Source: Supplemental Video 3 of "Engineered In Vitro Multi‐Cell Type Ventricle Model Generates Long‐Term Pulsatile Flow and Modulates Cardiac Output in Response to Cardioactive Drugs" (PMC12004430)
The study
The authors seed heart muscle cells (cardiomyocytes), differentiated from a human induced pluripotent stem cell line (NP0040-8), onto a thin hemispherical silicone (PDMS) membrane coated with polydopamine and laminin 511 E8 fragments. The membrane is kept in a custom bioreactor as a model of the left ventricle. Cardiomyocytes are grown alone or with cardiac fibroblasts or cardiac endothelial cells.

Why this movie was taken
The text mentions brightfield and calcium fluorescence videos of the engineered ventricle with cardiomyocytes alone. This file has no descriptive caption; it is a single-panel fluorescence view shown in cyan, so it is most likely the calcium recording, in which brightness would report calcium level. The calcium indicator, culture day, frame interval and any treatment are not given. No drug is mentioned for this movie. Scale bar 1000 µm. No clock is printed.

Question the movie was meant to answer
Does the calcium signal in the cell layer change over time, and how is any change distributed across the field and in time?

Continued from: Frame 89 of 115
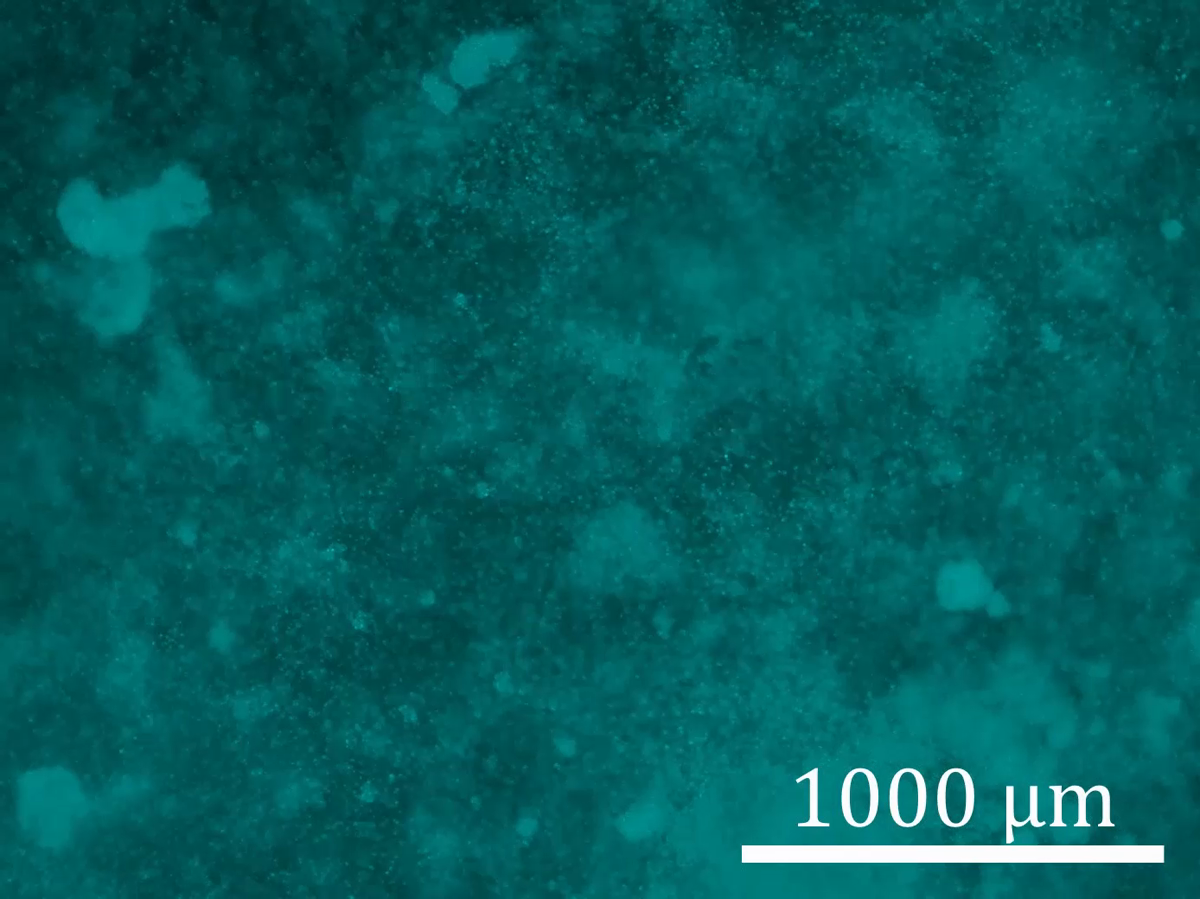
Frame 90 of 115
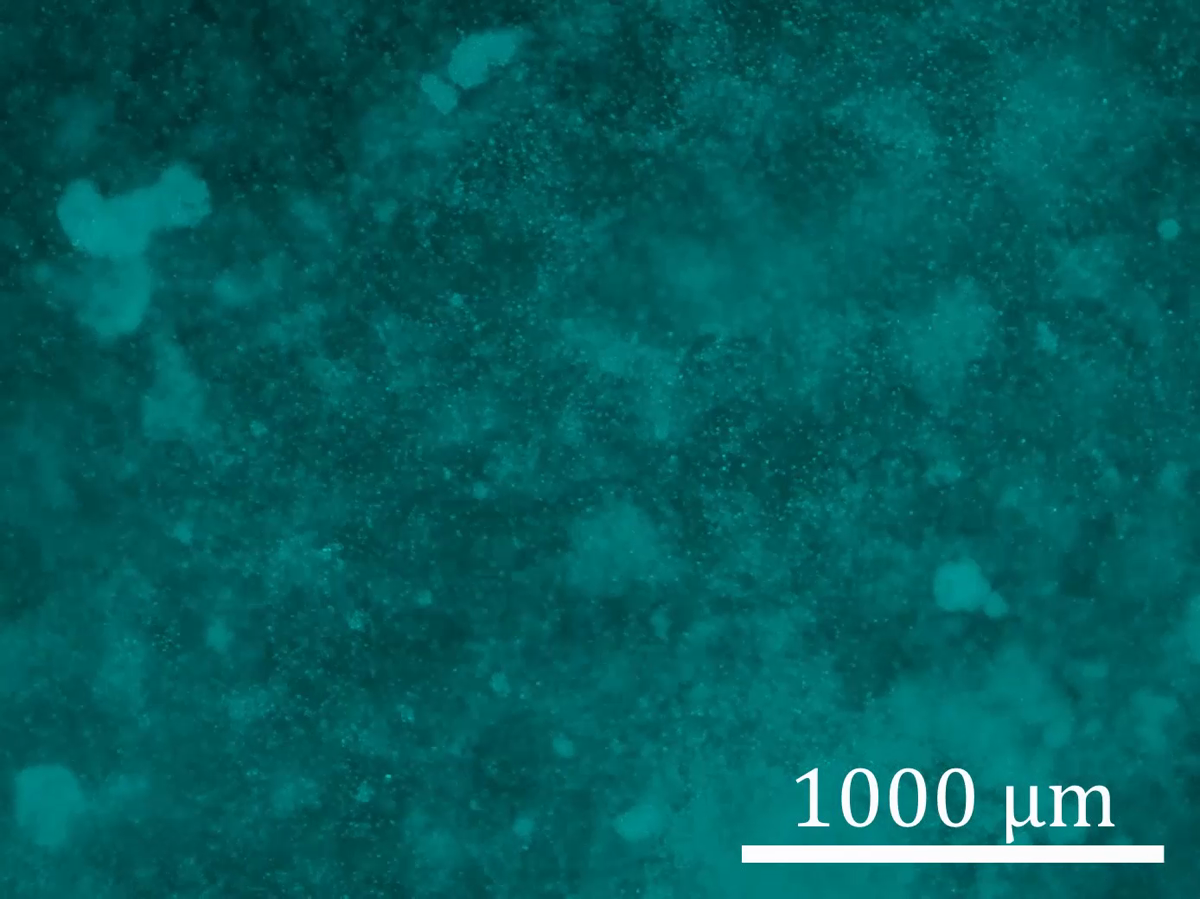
The fifth beat reverses from outward stroke to inward phase within one frame. The cluster at the far margin comes back about 7 µm, and the middle of the field and the rounded and lower-corner aggregates move 4 to 8 µm toward the large aggregate's side. Detaching crossbridges would let the stretched membrane recoil this way on the far side.

Nearer the large aggregate the movement is more than recoil. A diffuse patch about 200 µm below it shifts by roughly 10 µm and ends that far past its resting place, although it had hardly moved in the outward stroke. Cells there may shorten after those on the far side, or the suspended membrane may rebound. The large aggregate again barely moves, so the tissue must strain over a short distance, perhaps because stacked cells are stiffer or better anchored.

Nuclei become more discrete in places, though some remain streaked. The Hoechst signal cannot show whether calcium is still raised at this moment.

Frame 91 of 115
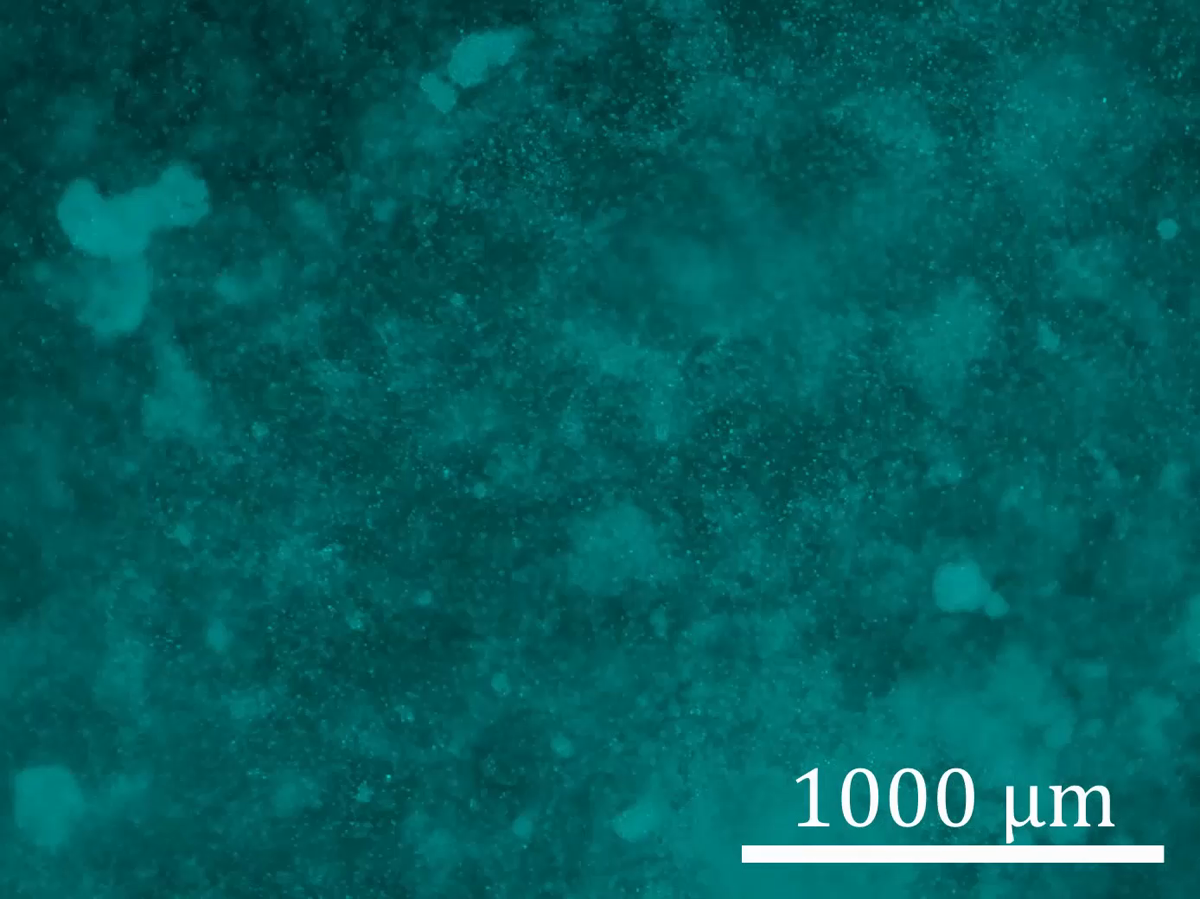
The cardiomyocyte layer is partway through relaxing from its fifth beat. The patch and small clusters below the large aggregate now move back by about 3 to 5 µm, away from that aggregate's side, but still lie about 5 to 6 µm past their resting place. The far margin creeps the last 2 µm to rest, the rounded aggregate is already there, and the lower-corner aggregate returns by a few micrometres. So the far side has finished while the tissue near the large aggregate is still being released, as in the earlier beats.

A later release of crossbridge tension near the large aggregate, or a suspended membrane settling after overshoot, would both leave this region last.

Many nuclei are still faint or slightly streaked although some clusters hardly move, so their smearing is an unreliable sign of shortening and may partly reflect slow refocusing or compression. The removal of calcium by SERCA is inferred from the mechanics only, since Hoechst does not report it.

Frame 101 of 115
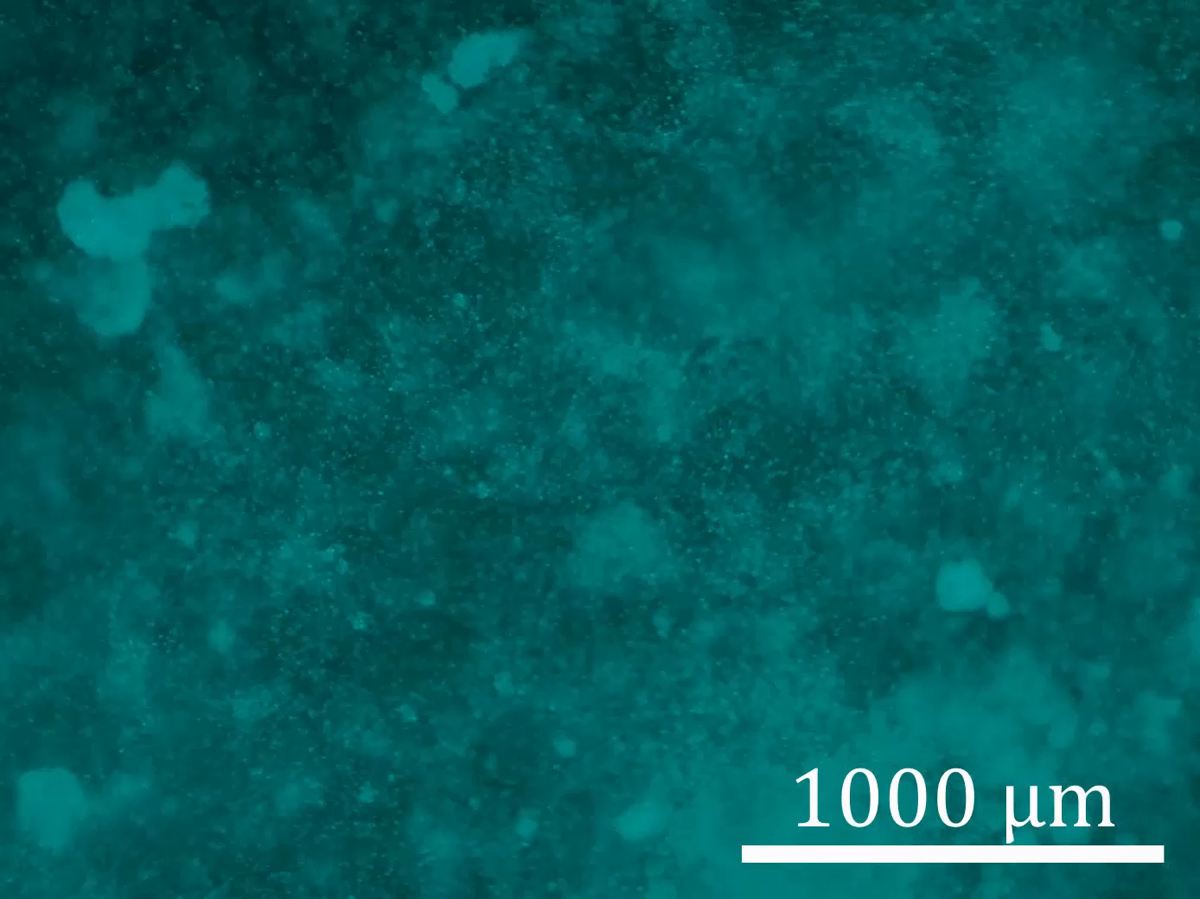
The cardiomyocyte layer starts a sixth beat by frame 101, after resting through frame 100. The cluster at the far margin shifts about 8 µm away from the large aggregate, clusters in the middle of the field 3 to 5 µm, and the rounded and lower-corner aggregates 2 to 3 µm, while many nuclei smear or fade. This repeats the earlier outward strokes, as expected if shortening cells on the far side or beyond this view pull the suspended membrane. The large aggregate moves only 1 to 2 µm, and the paired aggregate at the layer's upper edge about 3 µm, so that corner may be stiffer, better anchored or near a point of little motion.

This onset follows the last by about 12 frames. Allowing for repeated frames, all onsets so far fit one steady interval of about 13 frames, which suits regular pacemaker-like firing but would also suit a regular outside drive.

The calcium rise that should precede this stroke cannot be seen with a nuclear stain.

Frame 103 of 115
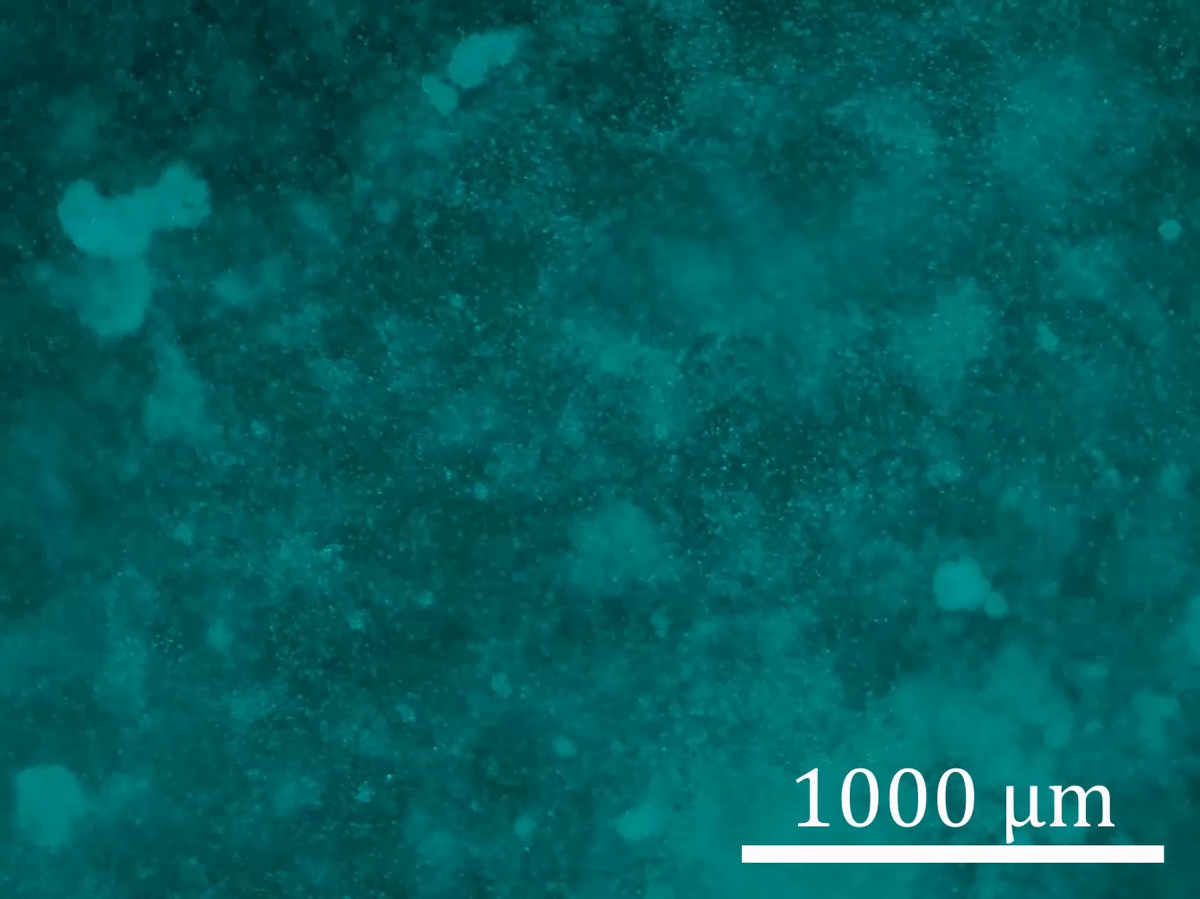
The sixth beat passes from its outward stroke into the inward phase. Frame 102 repeats frame 101; by frame 103 the rounded and lower-corner aggregates and the middle of the field move 4 to 8 µm toward the large aggregate's side, undoing the shift at frame 101, while the far margin has come back only about 3 µm and is still about 5 µm out. The patch and small clusters below the large aggregate go 5 to 7 µm past their resting place. The large aggregate stays almost fixed and the paired aggregate at the upper edge returns by about 2 µm, so the same corner again acts as the anchored or stiffer part.

Different regions are therefore out of step: some recoil while those near the large aggregate are drawn past rest, by later shortening or by rebound of the suspended membrane. An external drive could produce the same sequence.

The recurring outward and inward phases support reversible deformation over slow drift. Calcium removal is not visible with Hoechst and is only inferred from returning tissue.

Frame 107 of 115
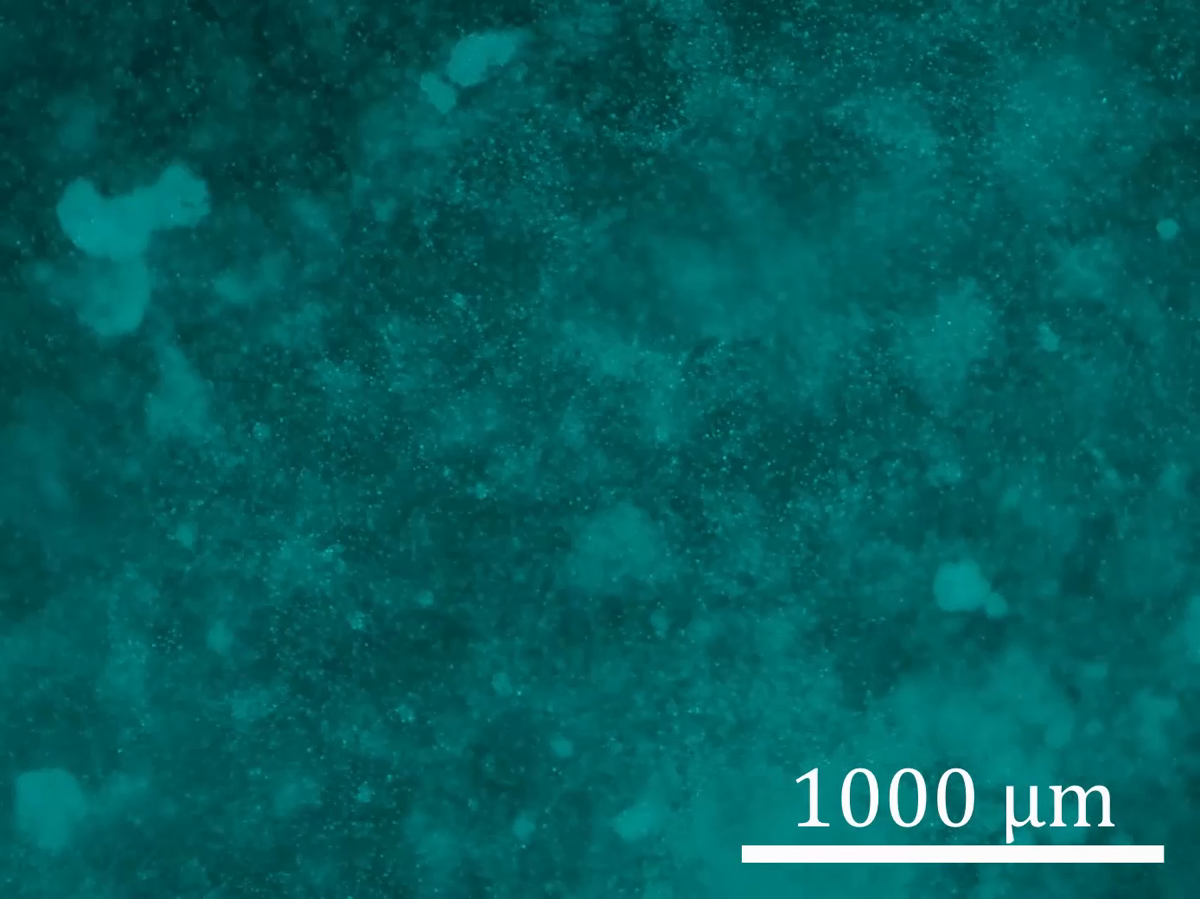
The cardiomyocyte layer settles after its sixth beat, region by region. The cluster at the far margin returns about 4 to 5 µm to rest by frame 104, and the rounded aggregate stays nearly still. The patch and clusters below the large aggregate are still 6 to 7 µm past rest at frame 104; by frame 107 they have moved back 4 to 5 µm, away from that aggregate's side, and the lower-corner aggregate has also returned by about 5 µm.

This late return near the large aggregate has followed every beat, so it belongs to the normal cycle of this sheet. A delayed release of crossbridge tension there, or the suspended membrane settling after rebound, could explain it, as could a repeating outside drive.

Below the large aggregate the nuclei keep sharpening through frame 107 although little movement remains, which fits slow refocusing or compression recovery. The aggregates hold their brightness, as expected of a DNA stain, whatever calcium is doing.

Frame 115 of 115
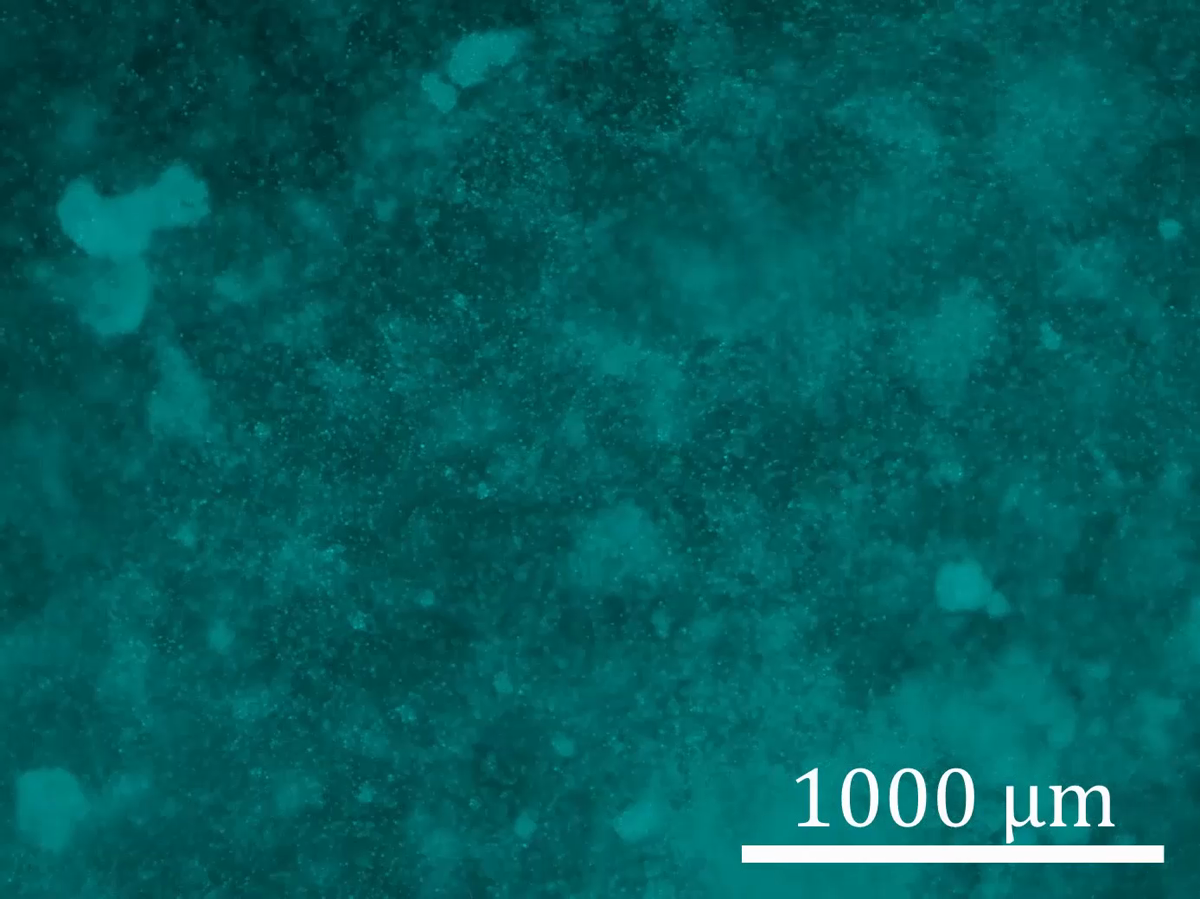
The cardiomyocyte layer appears to start a seventh beat just as the movie ends. It rests through frame 112, then by frame 114 the cluster at the far margin has moved about 4 µm and the rounded aggregate 2 to 3 µm away from the large aggregate, which again hardly moves. Frame 115 only repeats this picture, so the stroke is caught at its start and its final size is unknown. It comes about 13 frames after the last, as expected from the steady rhythm. Pacemaker-like firing fits, although a regular outside drive could match it.

Many nuclei fade or streak as the stroke begins, through motion, defocus or compression.

Across these notes the tissue repeats one deformation cycle: the far side is pulled outward, the tissue near the large aggregate is then drawn the other way past rest, and both return, followed by a pause. Hoechst shows this movement through the nuclei but cannot show calcium, so the absence of flashes or wavefronts says nothing about calcium transients, and shared movement alone cannot show that the cells are electrically coupled.

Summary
Human iPSC-derived cardiomyocytes form an uneven layer with dense aggregates on a flexible, laminin-coated silicone membrane. The title frames state that the stain is Hoechst, which marks DNA, that this piece of membrane floats in air, and that the video runs in real time. The puncta are therefore probably nuclei, and they act as markers of how the tissue moves.

In the part followed here, from frame 31, the layer rests and then moves briefly, with strokes first seen near frames 37, 49, 61, 76, 89, 101 and 114. About three in ten frames repeat the previous picture; allowing for that, the beats are evenly spaced, about 13 frames apart. Each complete beat has the same order. The far side of the field first shifts about 3 to 10 µm away from the large aggregate. The tissue below and beyond that aggregate then moves 3 to 10 µm the other way, past its resting place, while the far side returns. Finally this region returns too, and the sheet pauses. The large aggregate moves 2 µm or less, so the sheet strains rather than sliding rigidly. These are probably beats, in which crossbridge force deforms the suspended membrane and its elasticity restores it, but an outside drive cannot be excluded. The last stroke is cut off at its start.

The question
The movie cannot say whether calcium changes, because Hoechst does not report it. The signal itself is nearly constant. It falls by about 2% after the first recorded frame, mostly in the dimmest region and probably from background or compression. After that the mean over the field stays within about 0.5% and each region about 240 µm wide within about 1.3%. These small fluctuations accompany movement, focus and compression. No flash or wavefront would be expected from a DNA stain, so their absence is not evidence of weak or missing calcium transients. In the paper's separate Fluo-8 recording of cardiomyocytes on this membrane, resting on glass, the whole field brightens about 1.7-fold at each transient, which shows what a calcium signal looks like in this system. What does change over time here is position: the deformation covers much of the field within a frame or two and differs by region. It does not prove synchronous calcium release or electrical coupling, since mechanical drag could spread it.

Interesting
First, the corner holding the large aggregate barely moves while tissue a few hundred micrometres away shifts. Stacked cells may be stiffer or better anchored, or this may be a point of little motion. The uneven strain is fairly certain, its cause is not. Strain mapping, stiffness measurement and actin or sarcomere staining could test it.

Second, the far side and the tissue near the large aggregate move in opposite directions and slightly out of step in every complete beat. The second phase could be later local shortening, perhaps with delayed activation, or rebound of a membrane hanging free in air. The sequence is well supported, its cause is open. Faster imaging, a calcium or voltage dye on the same suspended membrane, and the myosin inhibitor blebbistatin would separate these: electrical delay should persist without force, rebound should not.

Third, the rhythm is steady, and the apparent 15-frame gap before frame 76 is explained mostly by repeated frames. Regular spontaneous firing is likely, but a regular drive is not excluded. Timestamped recordings with any bioreactor drive off, and electrical pacing, would decide.

